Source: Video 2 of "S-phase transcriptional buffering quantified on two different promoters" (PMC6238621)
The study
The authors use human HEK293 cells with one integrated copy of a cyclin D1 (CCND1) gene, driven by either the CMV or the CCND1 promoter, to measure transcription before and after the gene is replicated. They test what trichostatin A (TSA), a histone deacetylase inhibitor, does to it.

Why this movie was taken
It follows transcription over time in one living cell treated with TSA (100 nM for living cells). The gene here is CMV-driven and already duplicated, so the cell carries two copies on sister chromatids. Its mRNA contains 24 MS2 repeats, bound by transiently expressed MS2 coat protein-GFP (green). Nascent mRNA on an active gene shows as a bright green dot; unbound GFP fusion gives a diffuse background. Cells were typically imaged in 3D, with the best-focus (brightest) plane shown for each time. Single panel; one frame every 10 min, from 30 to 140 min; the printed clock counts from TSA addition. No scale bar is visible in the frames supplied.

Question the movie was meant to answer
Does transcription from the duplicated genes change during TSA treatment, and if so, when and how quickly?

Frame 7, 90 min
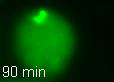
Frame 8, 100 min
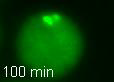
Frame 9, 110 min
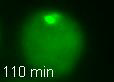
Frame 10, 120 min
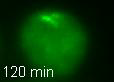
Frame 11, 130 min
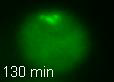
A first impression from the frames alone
Nascent RNA from two gene copies settles into a recurring three-node, bent layout. Seen: at 100 min the signal has an outer spot and an inner body with a second lobe. At 120 min it has a far end, a tail pointing into the nucleus and a separate remnant near the edge. At 130 min there are again three linked parts with the middle one lying deeper. At 110 min the nodes are merged. At 130 min the whole body spans roughly a fifth of the nuclear width by eye. Known: one integrated gene, once replicated, gives only two loci, and freely released mRNA should disperse rather than return to a similar layout 10-30 min later. Inference: the extra node is RNA held on something structured. Candidates are one sister with its 5' and 3' regions or flanking DNA opened out, MS2 RNA carried into flanking DNA by polymerases that fail to terminate under TSA, or transcripts retained at a nearby nuclear body. The notes weigh the shapes frame by frame but do not point out that the layout recurs.

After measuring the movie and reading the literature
Two active gene copies become irregular, layout unproven
In one drug-treated cell, glowing RNA at two sister gene copies changes from two blobs to longer, irregular shapes about 100 to 130 minutes after the drug, but only 2 of 4 frames show three peaks, their shapes differ, and two stretched blobs can imitate them.

The tests that would decide this (full 3D stacks, a DNA label, separate RNA probes, more cells) cannot be run here, and the recurrence test that could be run came out against the claim.

The cell carries one reporter gene that has been copied, so two sister genes should light up. From 50 to 90 min two bodies are seen. The first reader saw the later signal as a three-part bent layout that returns, and proposed RNA held on an extra structure.

A late change in shape is visible in this one cell. The lit area grows from about 15 pixels across at 70-90 min to almost 20 at 120 and 130, roughly 3 µm. Falling background may exaggerate this, but fitted bodies also lengthen at 120. Three maxima occur in 2 of the 4 claimed frames, 100 and 130 min. At 120 the signal is a fork: main body, inward tail and edge remnant.

Is a third node needed? I built images from two stretched bodies with clipping, noise and compression. They gave three maxima in 60 of 60 simulations for 100 min and 46 of 60 for 130. But they matched the observed count in only 10 of 60 at 110 and none of 60 at 120, where a third body clearly improves the fit. So two bodies can suffice at 100 and 130, and the strict two-body account fails at 120.

Recurrence is weak. The 100 and 130 min layouts share a deeper middle but differ in arms and bend (103 versus 137 degrees). After alignment the claimed frames resemble each other no more than they resemble the merged 110 min frame.

The likeliest account, by inference, is two sister sites that stretch and shift between samples, seen in one best-focus plane after deconvolution. The paper's enlargement at 100 min shows two streaks. A common smear is a serious rival: bodies share axes within most frames. Near-round bodies at 60 min, a reversed axis at 140 and the fork argue against it as the whole story. Retained RNA or opened DNA is neither shown nor excluded.

Neither of two other movies shows three maxima, but neither is matched in time and state. One fixed TSA cell in Fig S7A has an elongated body with a dot. The nearest outside result I opened is multi-lobed MS2 RNA on a large gene array (PMC4365385). What remains new is one cell with irregular sister bodies and one forked frame.

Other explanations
1. Imaging artefact alone (smear, astigmatism, deconvolution, clipping), about 0.2. For: bodies share long-axis angles within each frame: 70 min 13/15 degrees, 80 19/2, 90 31/16, 100 36/41, 110 32/23; in three-body fits also 120 11/30/11 and 130 17/17/31. Against: near-round at 60 min (ratios 1.06, 1.23); 140 points the other way (155); one smear cannot make the 120 fork. The two-body fit at 130 (178 vs 25) is weak evidence, only 27 degrees apart. No independent point source was available.
2. Released or retained RNA beside the genes, perhaps at a speckle, about 0.13. For: shapes extend as plotted site 2 falls; a third body at 120. Against: published retention depended on many splicing events; no marker here.
3. Opened sister gene or flank, or readthrough, about 0.07. For: the source describes TSA as decondensing chromatin; long very active genes form visible loops. Against: those genes are tens to hundreds of kb; no DNA or downstream probe; no TSA readthrough case in my searches.
4. Third gene copy, under 0.02. Against: single-copy Flp-In integration, at most two spots at 50-90 min.

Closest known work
Nearest: PMC6238621 (source, opened): same frames, and TSA sister separation; shape not discussed in what I read. Outside it, nearest is PMC4365385 (opened): MS2 RNA forms one to seven moving 'petals' around a locus; there a large multi-copy array, here a single-copy gene. PMC6901260 (opened): spliced mRNA retained at its gene; kinetics, not shape. PMC10582334 (opened): visible loops on long, very active genes (68-280 kb). PMC5161448 (opened by keyword): CCND1-MS2 cells under Wnt; nothing on duplicated or elongated sites found. PMC3351450, PMC3019111: abstracts only. Left as new: one cell with irregular bodies at a duplicated single-copy gene and one fork-shaped frame (120 min).

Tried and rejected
Round-Gaussian fits with 1-4 components improved in every frame, including plain two-spot ones, so they cannot count nodes. Rigid-alignment correlation did not separate claimed pairs from others. The first maxima were misled by the printed clock or nuclear body. The LoG detector missed the 30 min spot, found one maximum in Video 3 at 29 and 33 min where the spot looks double, and missed spots in 7 Video 1 frames, so its zeros are weak. In my first submission I said two bodies explain all but one frame; a check shows they also explain 110 min poorly, and this is corrected. Searches for TSA readthrough gave nothing usable.

